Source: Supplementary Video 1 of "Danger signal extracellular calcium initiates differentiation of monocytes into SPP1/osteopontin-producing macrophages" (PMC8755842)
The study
The authors isolate monocytes from human blood and culture them with raised extracellular calcium, without a priming signal such as LPS, to find out how calcium and the calcium-containing particles that form in the medium affect these cells. Cultures given the growth factors GM-CSF or M-CSF are used for comparison.

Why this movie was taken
It follows one culture over about a week. The caption gives no condition; from the text it is most likely freshly isolated monocytes in RPMI1640 with 10% serum and 2.5 mM calcium, with no added growth factor, but this is not certain. Single panel, greyscale transmitted light (probably phase contrast), no fluorescent marker. The printed clock runs from 0d 0h 0m to 6d 15h 0m, with frames apparently about 3 h apart. The field is 0.85 x 0.65 mm; scale bar 200 µm.

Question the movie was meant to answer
What happens to the number, survival, shape and behaviour of the monocytes over the days in this culture, and when?

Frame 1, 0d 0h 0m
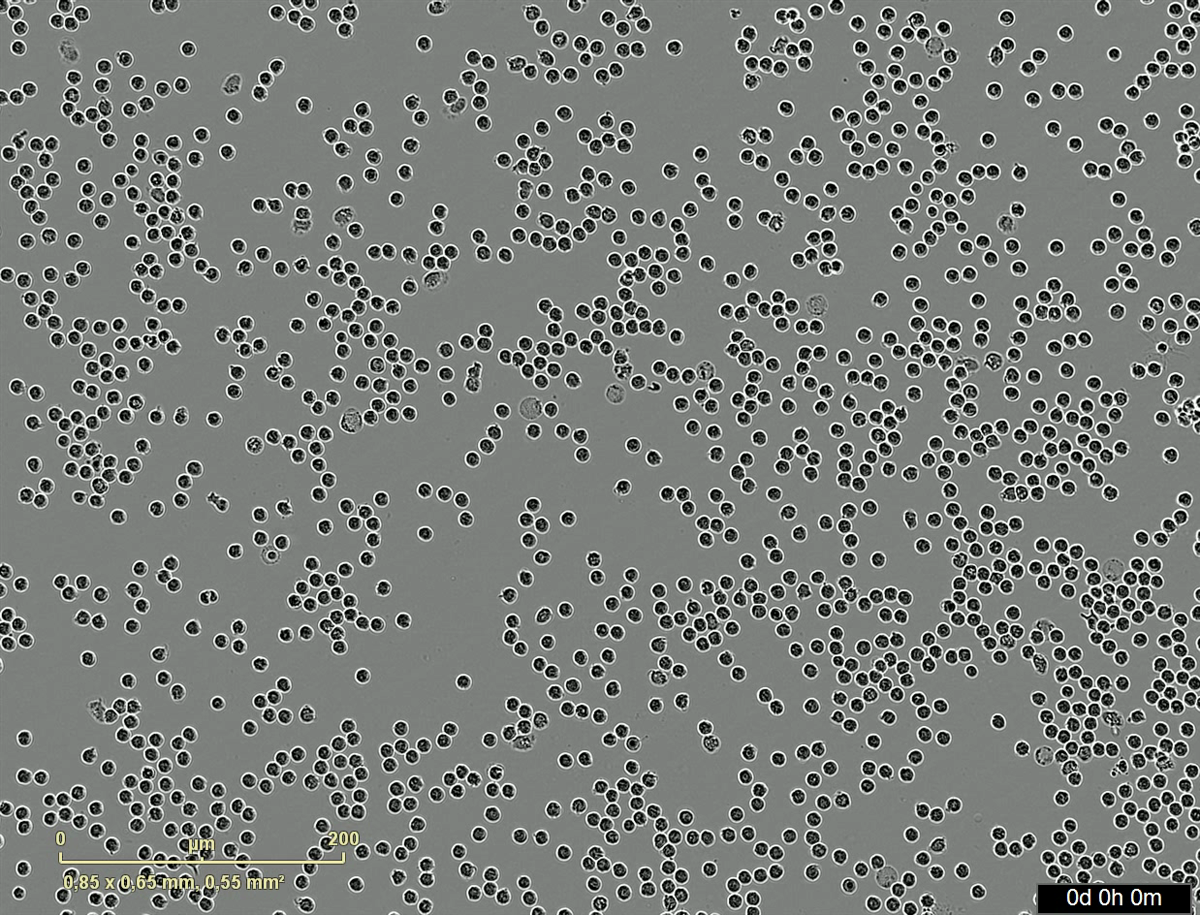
These are blood monocytes, short-lived innate immune cells that normally circulate for a day or so, then either die or enter tissue and become macrophages or dendritic-like cells. In other cultures, monocytes without M-CSF, GM-CSF or an inflammatory stimulus mostly undergo apoptosis within days, while growth factors keep them alive and let them spread and enlarge. Here the probable challenge is raised calcium alone. Monocytes can sense calcium through G-protein-coupled receptors such as CaSR, and calcium, phosphate and the serum protein fetuin-A can assemble into calciprotein particles that the cells engulf by macropinocytosis, a route linked in other work to NLRP3 inflammasome activation and IL-1β release (PMC7447633). The movie tests whether these cells survive and differentiate, or die.

At the start the population is freshly settled and not yet polarised. More than 1,200 cells, roughly 10 µm across, are nearly all round, compact and phase-dark with a bright rim, as expected of intact cells that have barely spread. They lie singly or in loose, touching groups, probably from uneven settling rather than active aggregation. A small minority are pale, swollen ghosts or irregular, granular bodies, probably cells damaged during isolation, though a few could be early spreaders or other blood cells. No particle deposit is evident yet.

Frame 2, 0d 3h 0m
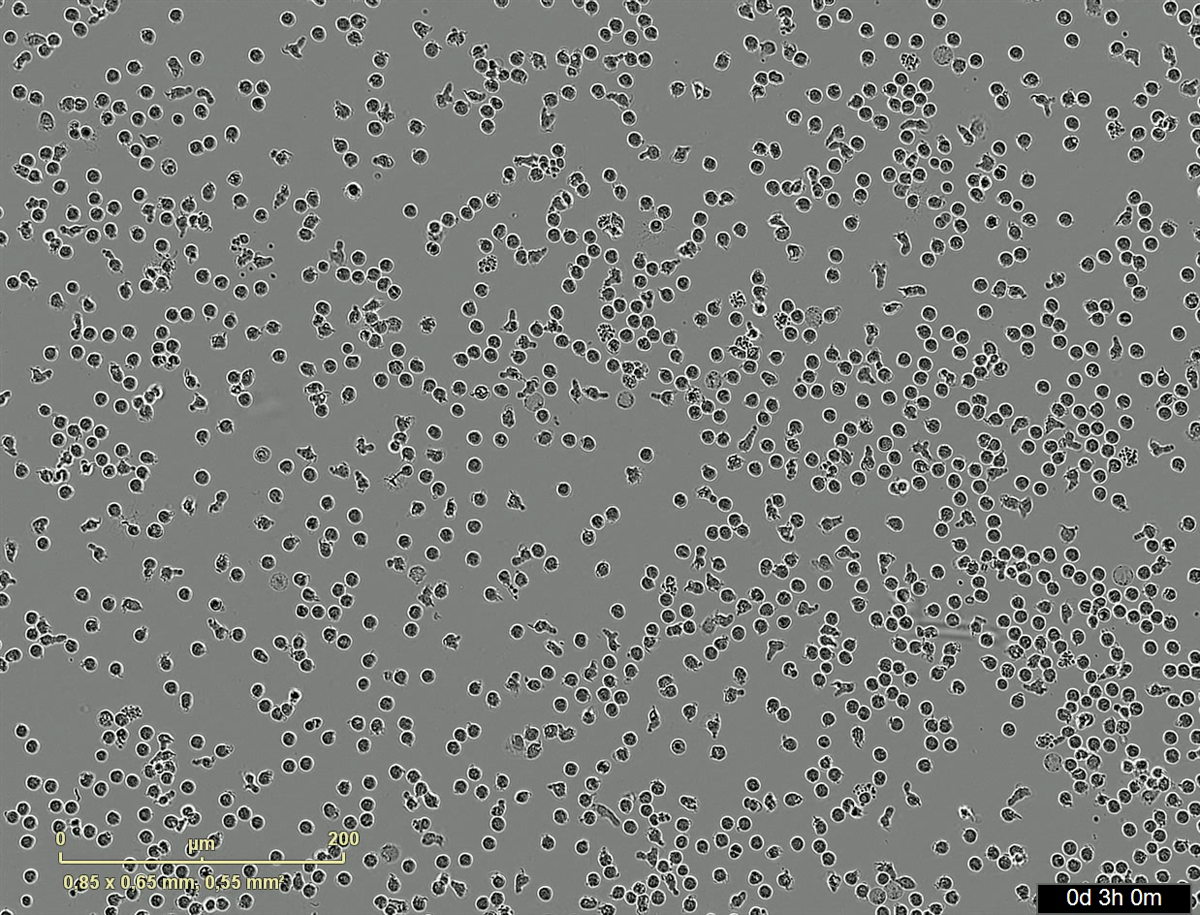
A subset of the monocytes has begun to attach and polarise. Within 3 h, a minority of the round cells have become elongated or pear-shaped with a broad lobe or narrow tail, and many others carry a small protrusion. This is the usual form of a crawling leukocyte: actin probably pushes out one side while myosin II contracts the rear, with integrins gripping the plastic or adsorbed serum proteins. The long axes point in all directions, so nothing suggests a shared chemotactic cue. Settling alone could trigger this, so it cannot yet be credited to calcium.

The loose groups have partly dispersed, which favours uneven settling over active aggregation. Crawling probably contributes, because the layer has not drifted as a whole: roughly a sixth of the cells sit where they were, and the dense and sparse areas are kept. Some round cells may still have rolled short distances.

Most cells remain round and intact, and their number is not clearly lower. A few grape-like, fragmented bodies, more evident than before, are probably early apoptotic cells, though small clumps of debris or platelets could look similar.

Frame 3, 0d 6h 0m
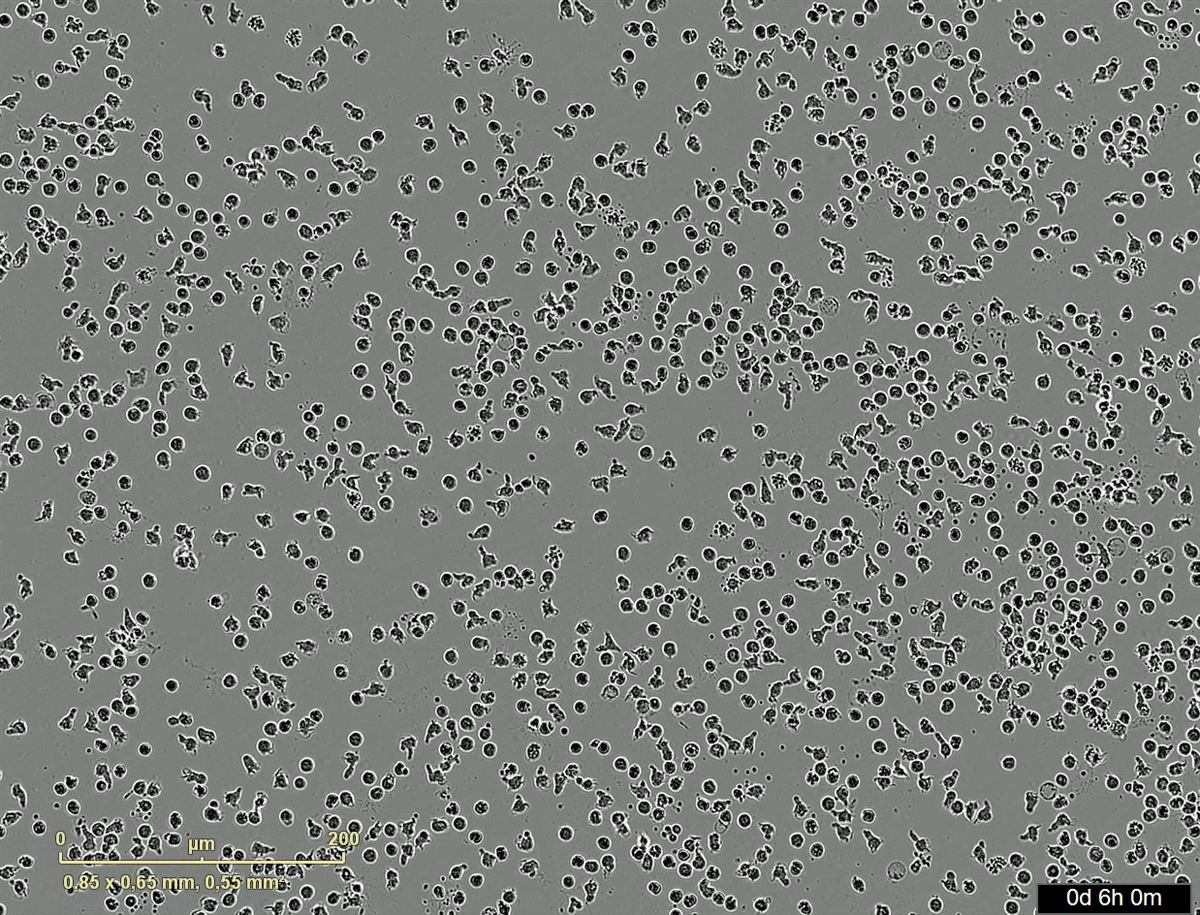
The monocytes are now diverging: more are crawling or attaching, while some are breaking up. Irregular, pear-shaped or multi-lobed cells have become much more common, though many remain round. Polarised cells still point in all directions, so motility is increasing without an evident shared cue.

Cell death is also clearer. Grape-like bodies are more numerous, small dark fragments now lie between cells, and a few flattened, granular remnants have thin, radiating or beaded threads. This fits apoptosis, in which caspase-activated ROCK1 drives blebbing; in other work, dying monocytes extend beaded protrusions that shed apoptotic bodies. Platelets or retraction fibres could explain some of this material, and particles from the medium cannot be excluded. Total number is not obviously lower, so death still involves a minority.

Several tighter clusters now hold irregular cells, some beside fragments. Neighbours may be drawn to dying cells to engulf them, but no uptake is visible, and chance contact or adhesion is possible.

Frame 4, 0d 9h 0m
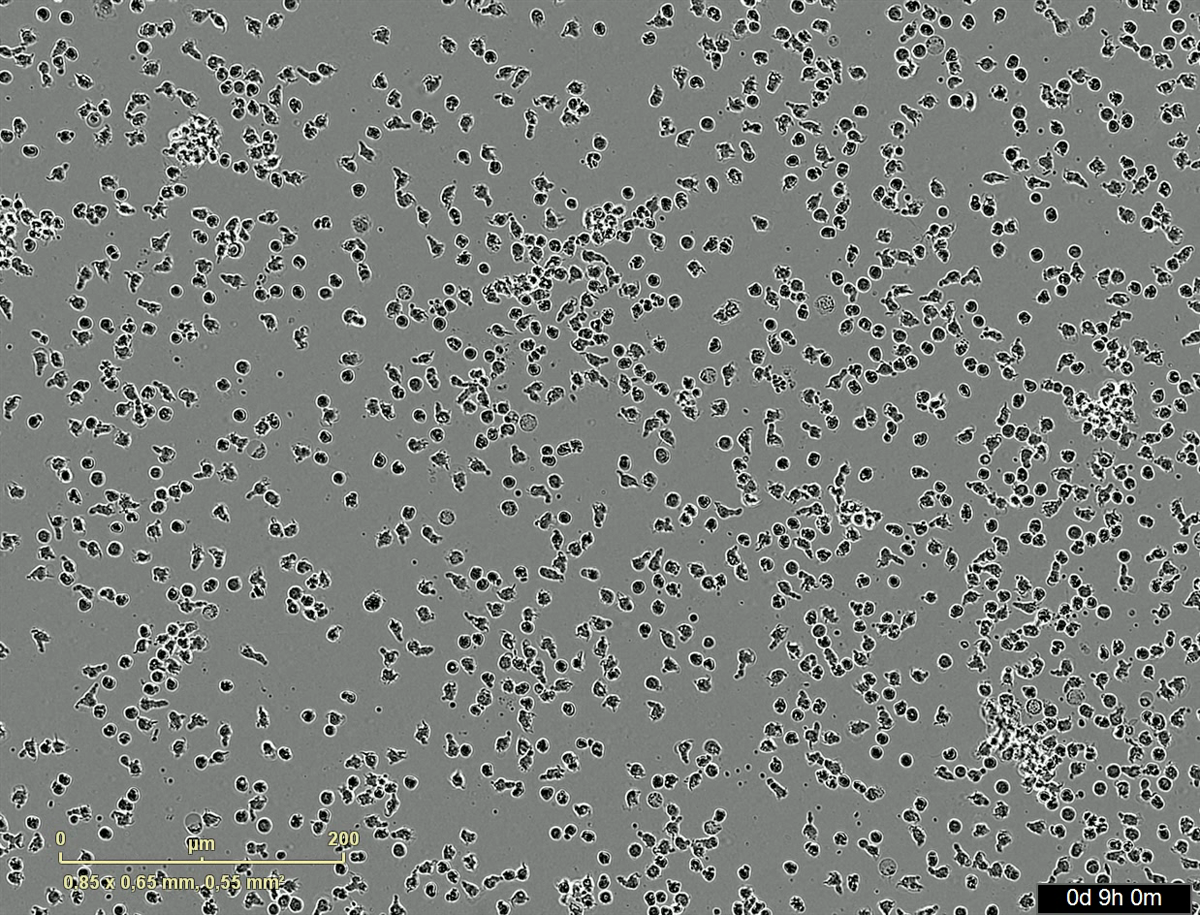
The monocytes have begun to aggregate. Within 3 h, several discrete, compact clusters have formed where cells were looser or merely touching, the largest about 65 by 90 µm. Their overlapping, phase-bright outlines suggest cells piling on one another. The clusters are too rapid to be growth by division, so they must come from recruitment and cell-cell adhesion, probably through integrins such as LFA-1 binding ICAM-1. Most cells between them remain dispersed, which argues against simple drift, although individual paths cannot be followed at this interval. Early grouping still looks like settling, but this is a different process.

The thread-bearing remnants have largely disappeared, and two large clusters lie near earlier debris-rich areas. Dying cells may therefore release attractants such as ATP, and the gathering cells may engulf fragments, but neither is shown; debris could also have detached or been buried in clusters. Small fragments persist, while most cells are intact and more are irregular or polarised, so there is no mass die-off yet.

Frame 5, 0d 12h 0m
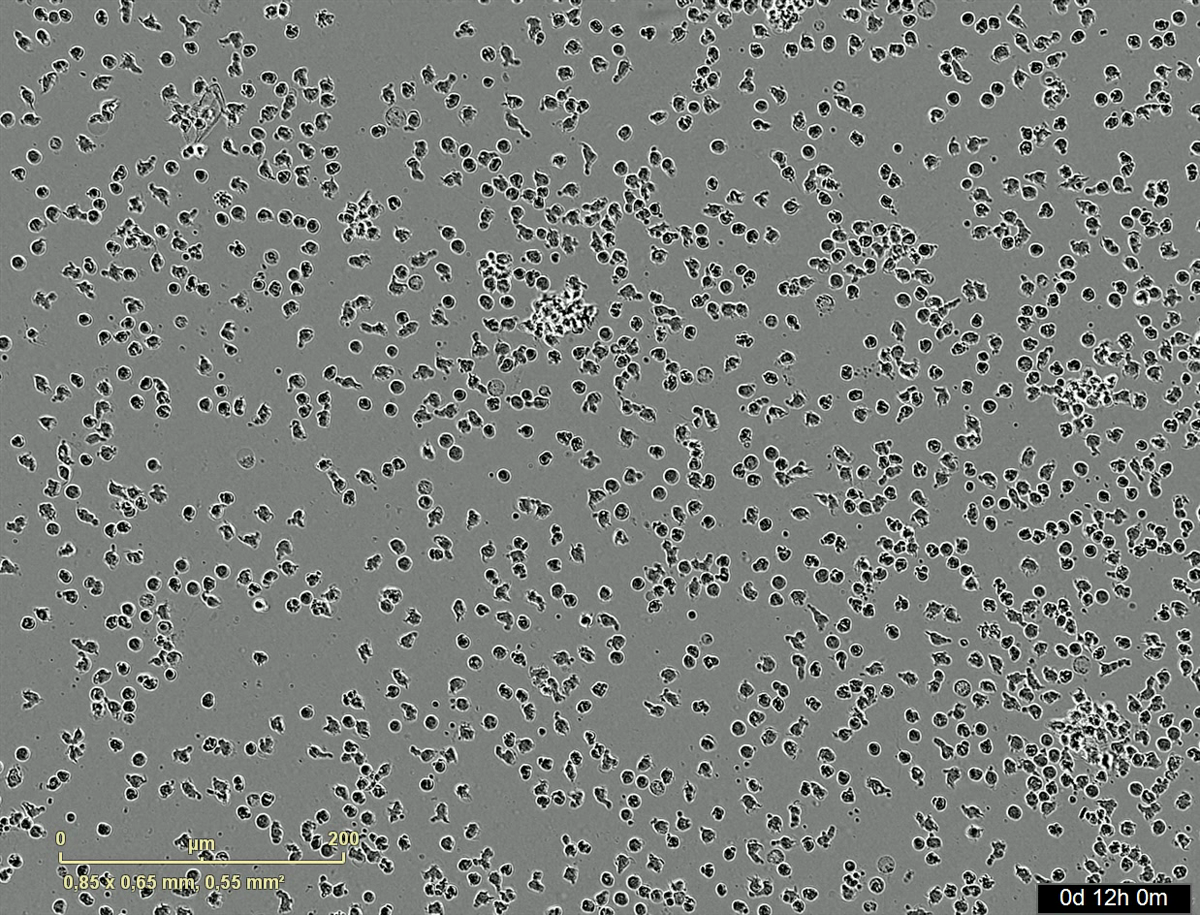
The monocyte clusters are turning over rather than simply growing, so their adhesion looks reversible. In the upper-left cluster, the packed cells have loosened around a thin, folded, refractile object. The small cluster right of centre has gone, and a compact new one has formed near the middle of the field, perhaps by merging of the two looser groups seen there before. The large lower-right cluster has become rounder and shifted by roughly 50 µm, either by cells joining one side and leaving the other or by the loosely attached mass sliding.

The exposed object suggests that some clusters assemble around material the cells try to engulf, as phagocytes do with targets too large for one cell. It could be a fibre, matted debris or a mineral deposit; its composition cannot be told here, and it may have only drifted in.

Elsewhere, round and polarised cells still coexist. Fragments persist, but cell number is not clearly lower, so there is still no mass death or lasting spreading.

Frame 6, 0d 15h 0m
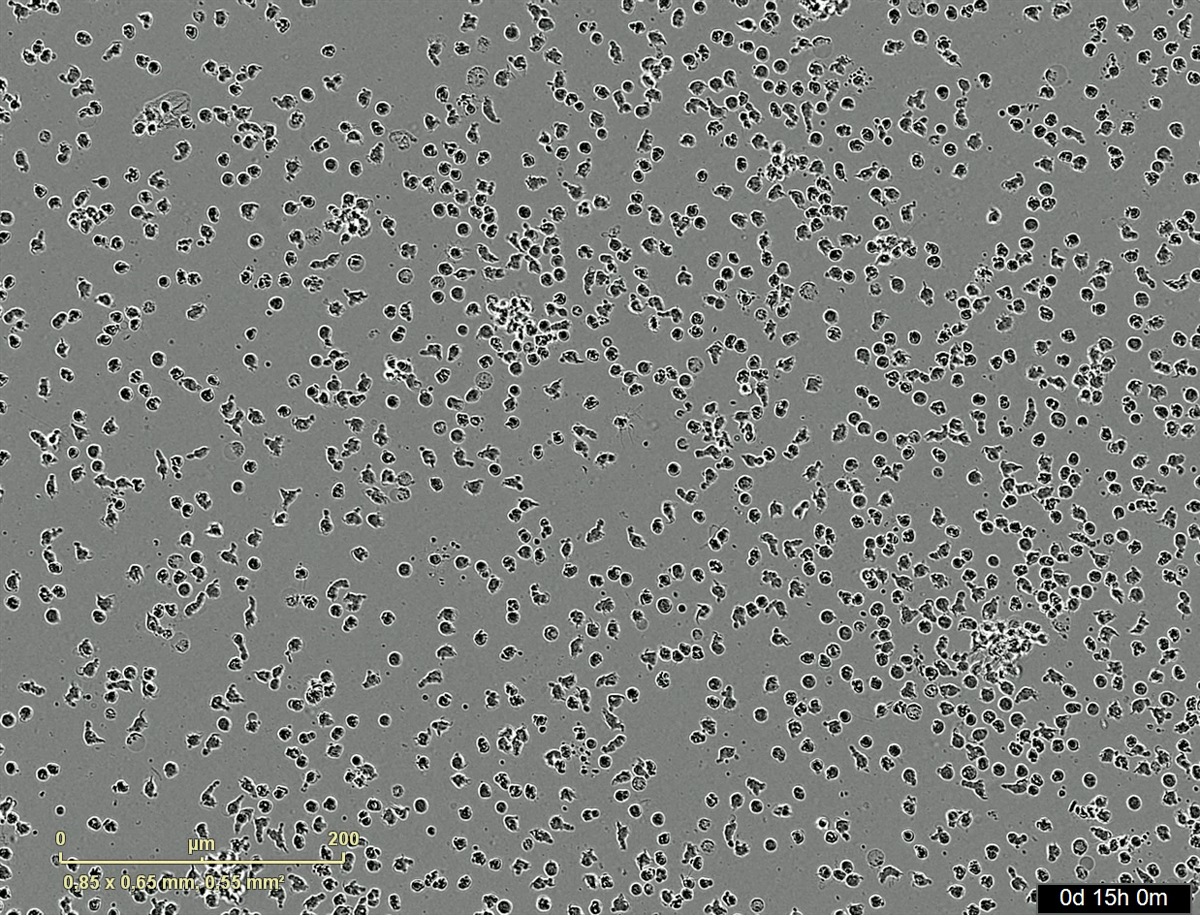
The monocyte clusters now move as units while the cell layer around them is not carried along. The large lower-right cluster has moved roughly 90 µm up and to the left in 3 h, about 0.5 µm/min, which crawling leukocytes reach easily in other work. Bodies that hold still in every part of the culture, including beside this cluster, keep their arrangement, so medium flow sweeping the layer cannot explain it. The cluster may have crept as a mass of crawling cells, slid over anchored neighbours, or gained cells on one side while losing them on the other; paths cannot be traced across 3 h. The upper-central cluster shifted only about 35 µm, and the right-edge one loosened near its place, so each cluster behaves on its own. The new cluster at the lower-left edge may have formed there or crept in.

Adhesion within clusters survives this movement. The lower-right mass remains compact, with streaky refractile material among its cells, and the upper-left folded object keeps cells along one edge. This supports cells binding to foreign material or debris, but not yet engulfment.

A thread-bearing remnant near the centre and scattered fragments show that death continues. Most cells remain intact, round or polarised, with no sustained spreading or clear loss.

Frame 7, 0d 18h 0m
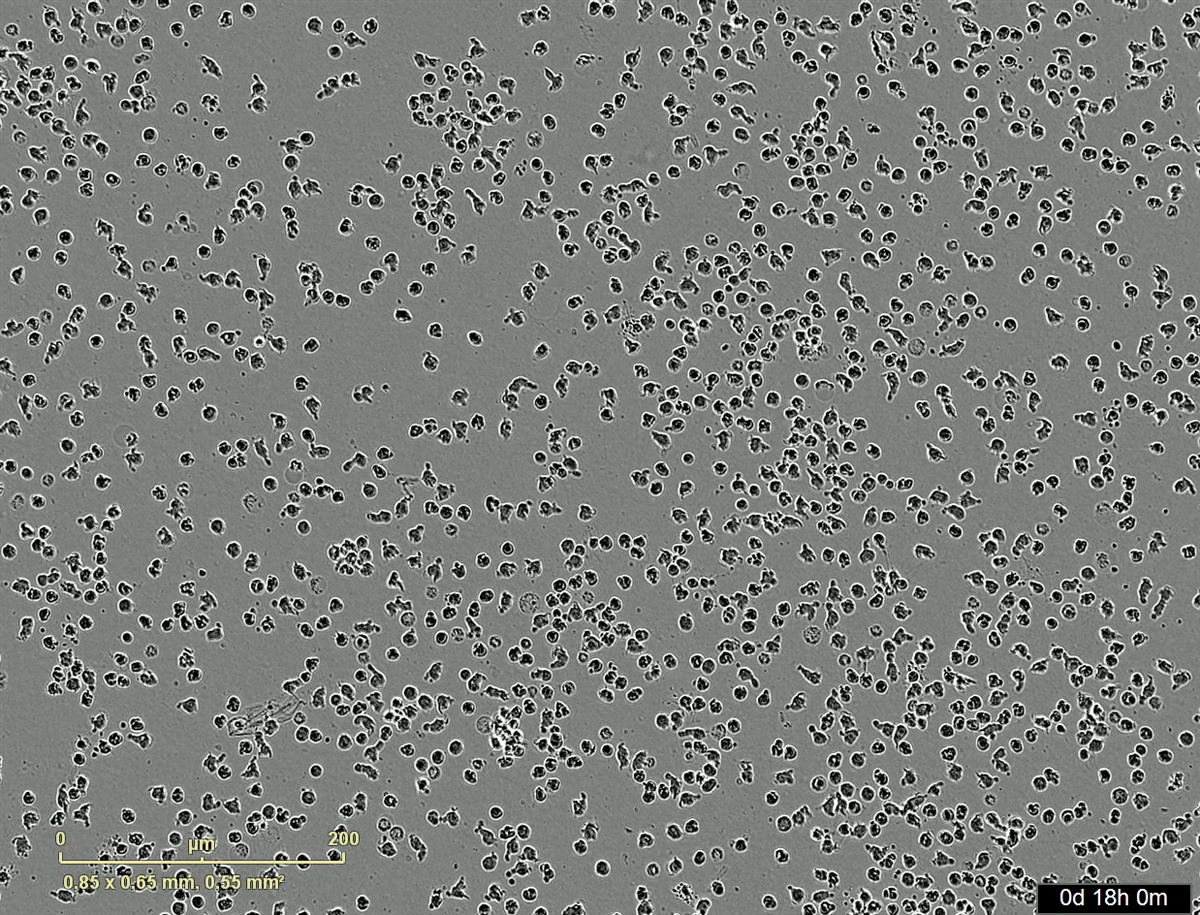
The monocytes remain an attached layer that rearranges locally. The imaged view has itself moved by about 0.25 mm, so the large lower-right cluster has passed out of sight rather than dissolved. In the shared area, dense and sparse regions are kept and one small cluster has stayed in place. A compact cluster now at lower centre lies about 55 µm from where the upper-central one belonged, and is probably the same one, shifted or partly rebuilt. This again fits cell-cell adhesion within clusters that move or turn over individually.

Against this background, a folded object closely resembling the earlier one now lies roughly 0.2 mm from its old place among the cells. If it is the same object, it is loose and not held by the monocytes, and few cells now touch it, which weakens the idea that they are engulfing it.

Most cells are intact, with round and polarised forms still mixed and density in the shared area similar. Fragments, pale granular bodies and fine threads show that a minority are still dying; some threads could be retraction fibres. Neither mass death nor lasting spreading has begun.

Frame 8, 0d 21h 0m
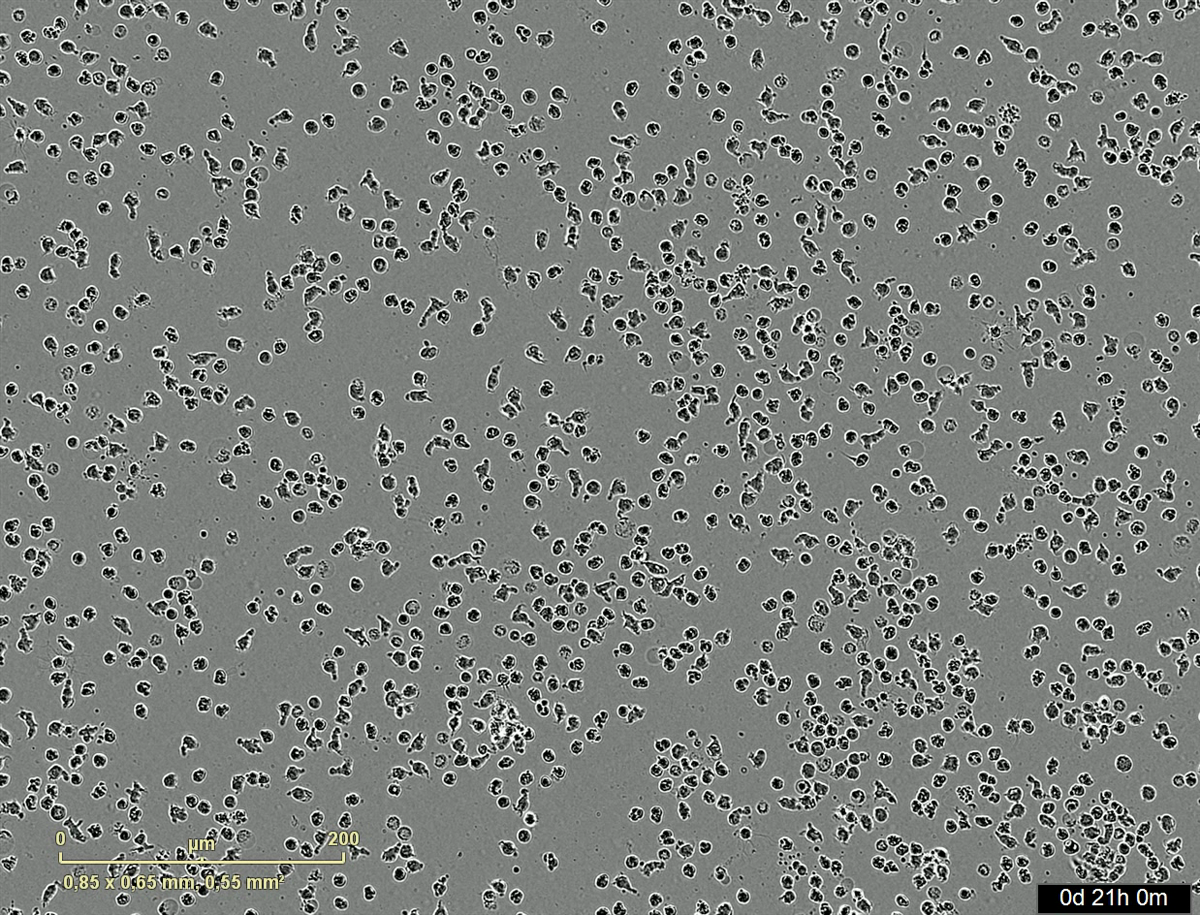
The monocytes keep aggregating while a minority die, now perhaps in more than one way. The compact cluster at lower centre has stayed almost in place and recruited or retained cells, becoming somewhat larger and more tightly piled, while the pattern of single cells around it has rearranged. The layer as a whole has not moved, so this fits a slow aggregate among crawling cells. Further clusters now lie toward the lower right, probably gathered there by the same crawling and adhesion. The folded object has left the area, so this cluster at least does not depend on it.

Several smooth, pale, balloon-like bodies, slightly more evident than before, lie beside intact cells. They are probably swollen membranes of cells that have lost their contents, as in secondary necrosis or pyroptosis; morphology cannot separate these. In other work, calcium sensing with uptake of calciprotein particles drives NLRP3 activation and pyroptosis in monocytes (PMC9854345), but nothing here reports inflammasome activity. Pale granular cells and fragments also persist. Most monocytes remain intact, round or polarised, without clear overall loss or sustained spreading.

